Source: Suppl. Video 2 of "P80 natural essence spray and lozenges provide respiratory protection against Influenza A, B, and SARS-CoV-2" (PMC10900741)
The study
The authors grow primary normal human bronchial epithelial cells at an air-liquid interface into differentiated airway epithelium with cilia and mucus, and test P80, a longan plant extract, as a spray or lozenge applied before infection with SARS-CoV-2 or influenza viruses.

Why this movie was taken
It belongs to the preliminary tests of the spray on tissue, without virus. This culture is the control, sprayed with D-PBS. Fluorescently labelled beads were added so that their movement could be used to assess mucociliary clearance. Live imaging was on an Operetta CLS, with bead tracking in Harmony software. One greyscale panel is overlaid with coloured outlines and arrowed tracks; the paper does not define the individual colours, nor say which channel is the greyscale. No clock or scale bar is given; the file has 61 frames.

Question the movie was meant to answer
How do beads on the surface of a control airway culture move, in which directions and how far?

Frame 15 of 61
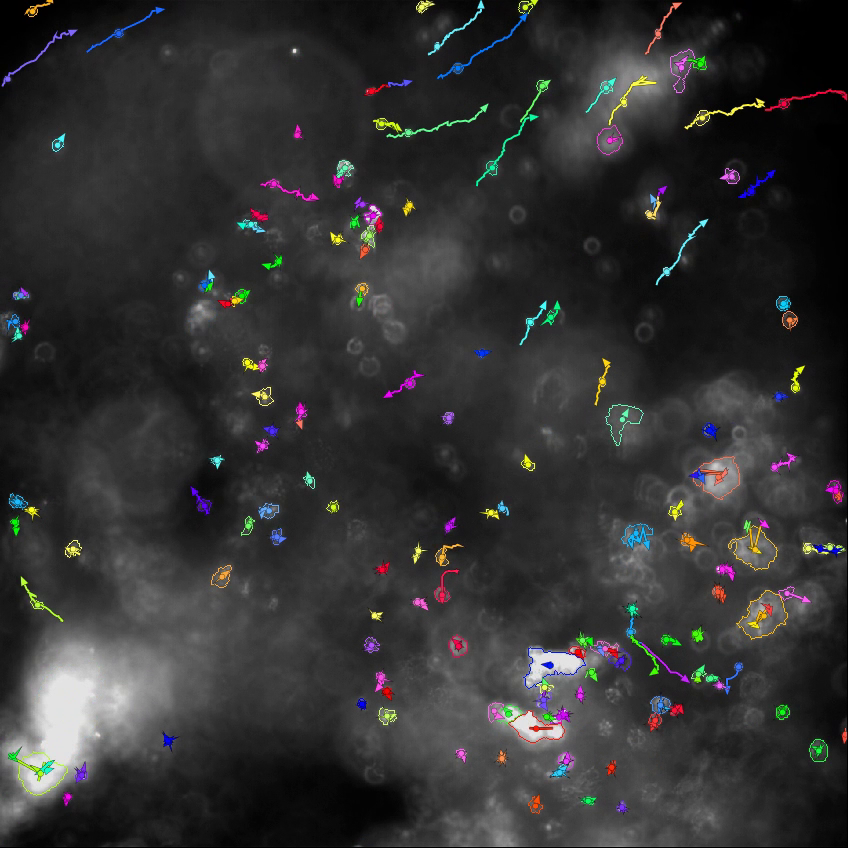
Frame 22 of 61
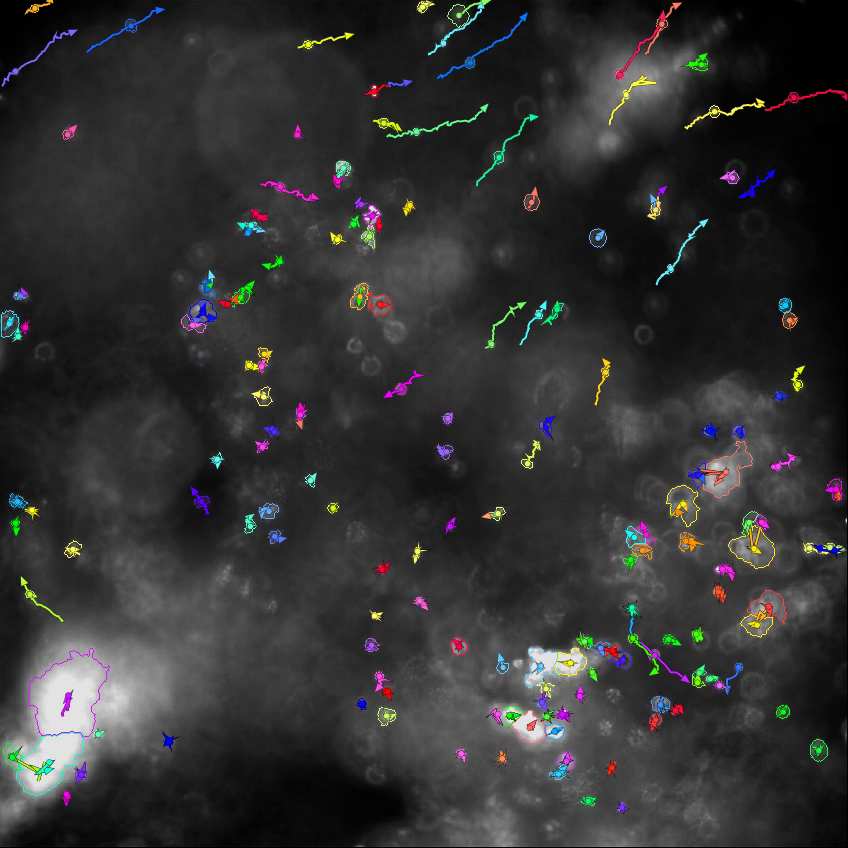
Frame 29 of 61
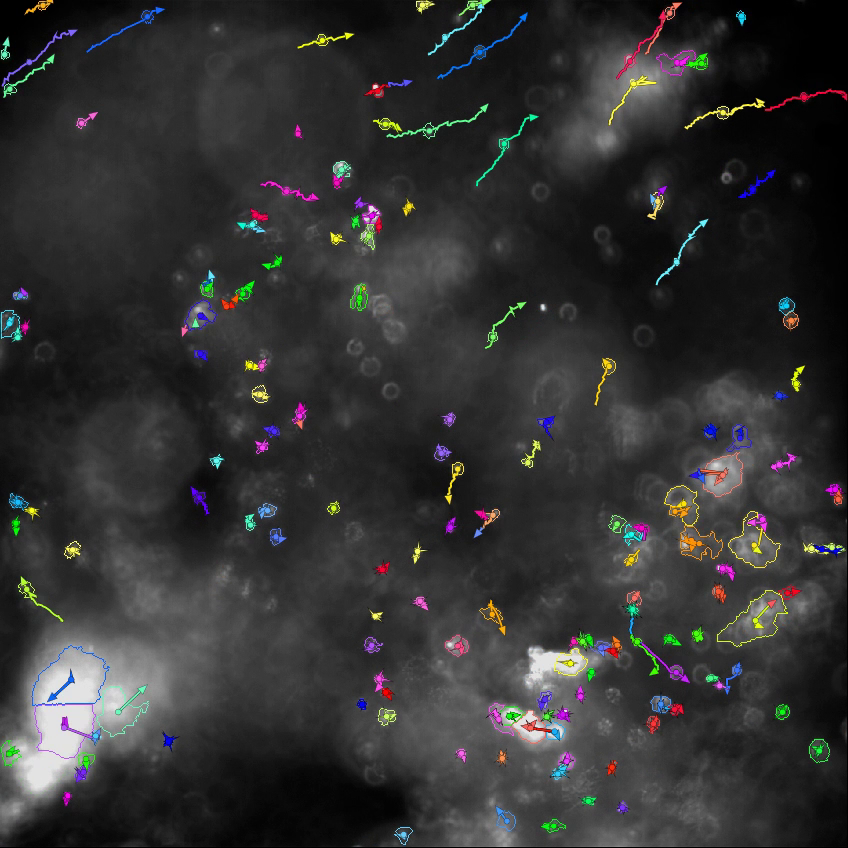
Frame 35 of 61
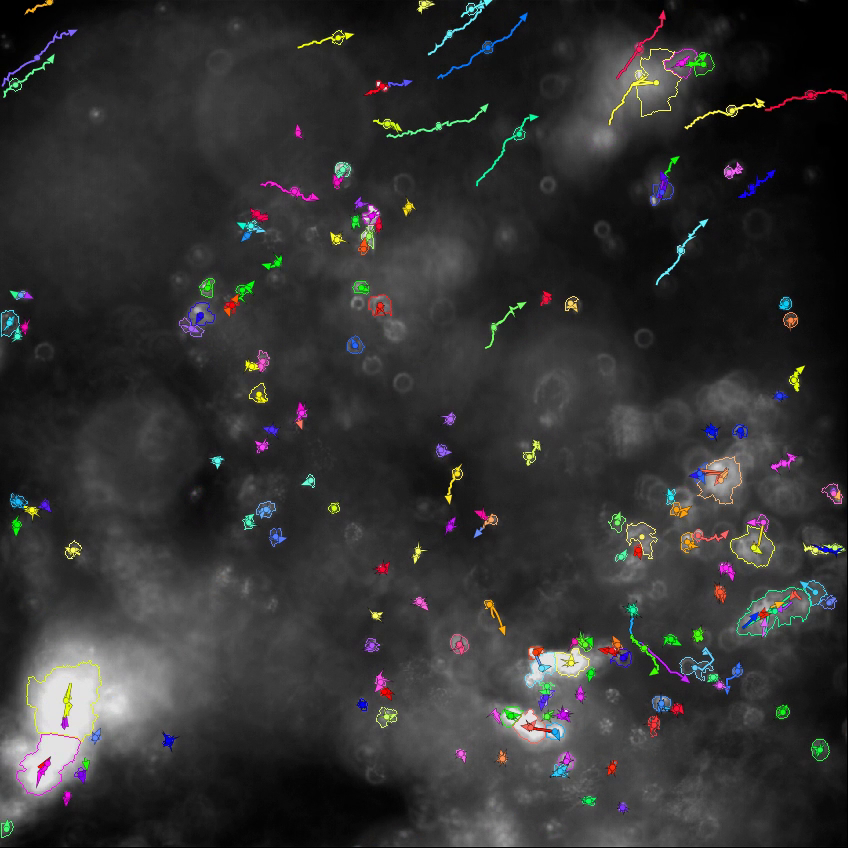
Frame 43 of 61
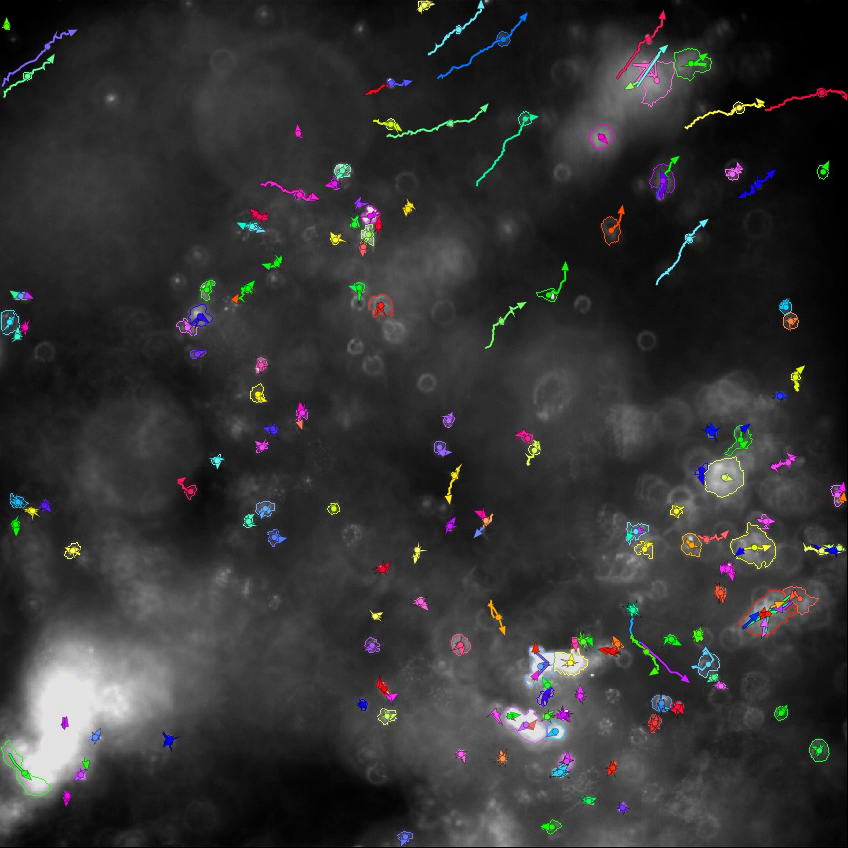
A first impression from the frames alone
Repeated out-of-plane eddy beside the bead clumps. Seen in frames: beads sweep toward the clumps (about 15-22 and again 41-48), change from rings to sharp spots, then return blurred (23-28 and 49-58). The two returns are about 27 frames apart, while surrounding beads only jitter. Established knowledge: cultured bronchial epithelium can form local swirls. Inference: a vertical roll with fast and slow phases could come from an isolated ciliary patch, flow deflected by the clump, or a bead on a flexible mucus tether. A clump fixed in such a recirculation might also collect beads. Two loops do not establish a period.

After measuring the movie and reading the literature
Two beads circle beside an airway tissue edge
In one untreated airway culture, two beads turn in a small tilted loop beside the tissue edge instead of being carried straight away, and one of them can be followed through one full turn and most of a second.

What drives this motion was not tested: no recording has cilia stopped, cilia labelled live, a frame interval or a depth scale.

What is seen is that beads beside the small clumps circulate. After subtracting the static background from Suppl. Video 2, both beads that could be followed through the site turn back and close a loop, while five stationary neighbours stay within about 9 px. Bead B sweeps down towards the tissue edge in frames 16-22, changing from a ring to a sharp spot, then returns blurred. It nearly stops in frames 31-38, descends again in frames 39-47, and returns a second time.

The obvious objection is that the two sweeps are different beads. The coloured track hides the bead at the critical time, but Suppl. Video 1 shows the same field without tracks, and its brightfield signal follows bead B through the turn from frame 27 to 47. It is one bead, making about one and two-thirds circuits. Bead A makes a wider loop, 152 px long and closing to 11 px, then leaves. Its identity before frame 22 is uncertain.

The depth change is real. The two videos show beads in different focus, and bead B peaks first in Video 2 and two to four frames later in Video 1 on both passes. Which side is up is unknown.

Several measurements limit the reading. Bead B's second pass nearly retraces itself, so its handedness is within error. It is also displaced from the first pass and about three times slower on the approach, and then moves equally fast both ways. Repeated fast and slow phases are therefore not supported. Nor is a rhythm: beads A and B recur after about 9 and 25 frames. Neither bead is captured by the clump.

The likeliest cause is recirculating fluid driven by cilia on the tissue band that curves around the site. Brightfield flicker supports this only weakly, since it is also raised to the right of the clumps and bright beads inflate it. A mucus tether remains possible for bead B's second pass, but fits poorly with two different orbits and one bead leaving.

The P80-treated culture has a larger, mostly in-focus swirl; a tilted loop was not established there.

The paper reports particle speed only. Cilia-driven circular bead motion in washed human bronchial cultures is well described (PMC5799192), and simulations predict patch-scale vortices that briefly hold particles (PMC12779159). What remains new is modest: a loop mainly in depth at a tissue edge, in two beads of one culture.

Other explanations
1. Two different beads on open paths: rejected for bead B by continuous brightfield tracking f27-47. Open for bead A before f22. ~4%.
2. Bead on an elastic mucus tether: for it, bead B's second pass nearly retraces itself and stalls at one end. Against it, its first-pass legs are ~16 px apart, two beads share the site with recurrences of 9 and 25 frames, and bead A leaves smoothly. ~12%.
3. Flow deflected by the clump: needs an outside stream, but neighbouring beads only jitter and the broad stream is in the upper field. The clump may shape the flow. ~12% as the driver.
4. Evaporation or thermal convection: expected over wider areas than a ~100 px patch at a tissue edge. ~6%.
5. Stage or focus movement: excluded by drift <=0.15 px and neighbours that do not change together.
6. A slow ciliary rhythm: not supported; two beads recur at different intervals.
7. The whirl feeds the clump: 0 of 2 followed beads were captured.
(Rivals 1-4 and recirculation overlap; deflection is itself a recirculating flow.)

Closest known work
NEAREST, opened: PMC5799192 (keyword passages). Washed human bronchial cultures with 1-um beads in PBS: beads immobile where ciliated cells are lacking, elsewhere linear or circular swirls with radii from 10 um, clockwise and counter-clockwise together. Same: cell type, bead assay, local circulation beside immobile regions. Differs: swirls are described at the epithelial surface; keywords vertical, recircul and out-of-plane had no match.
Opened: PMC12779159 (passages). Simulated cilia patches give local vortices that temporarily trap particles; cites vertical vortices from metachronal waves. Same: patch-scale 3D recirculation. Differs: a model, published later.
Opened by keyword only: PMC5510807 (no match for vortex, loop or swirl); PMC11870595 (swirl-like polarity in brain ventricles, no bead loop).
Abstract only: PMC4975472, whole-culture mucus swirl model.
LEFT AS NEW: a bead loop mainly in depth at a tissue edge, in two beads of one culture.

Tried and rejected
Automatic linking of V1 orange spots is not used as evidence: its 12 px link limit cannot follow the fast legs, it did not return beads A or B, and its largest turns were mostly jitter. Its counts (3 of 42 against 41 of 510 tracks turning >180 degrees) are not compared between treatments. V2 detection failed under coloured glyphs in f39-45, so V1 brightfield was used. Lag-1 autocorrelation of brightfield did not separate beating from slow tissue change. A 27-frame period, repeated fast and slow phases, a shared handedness on every pass, and capture by the clump were all dropped.

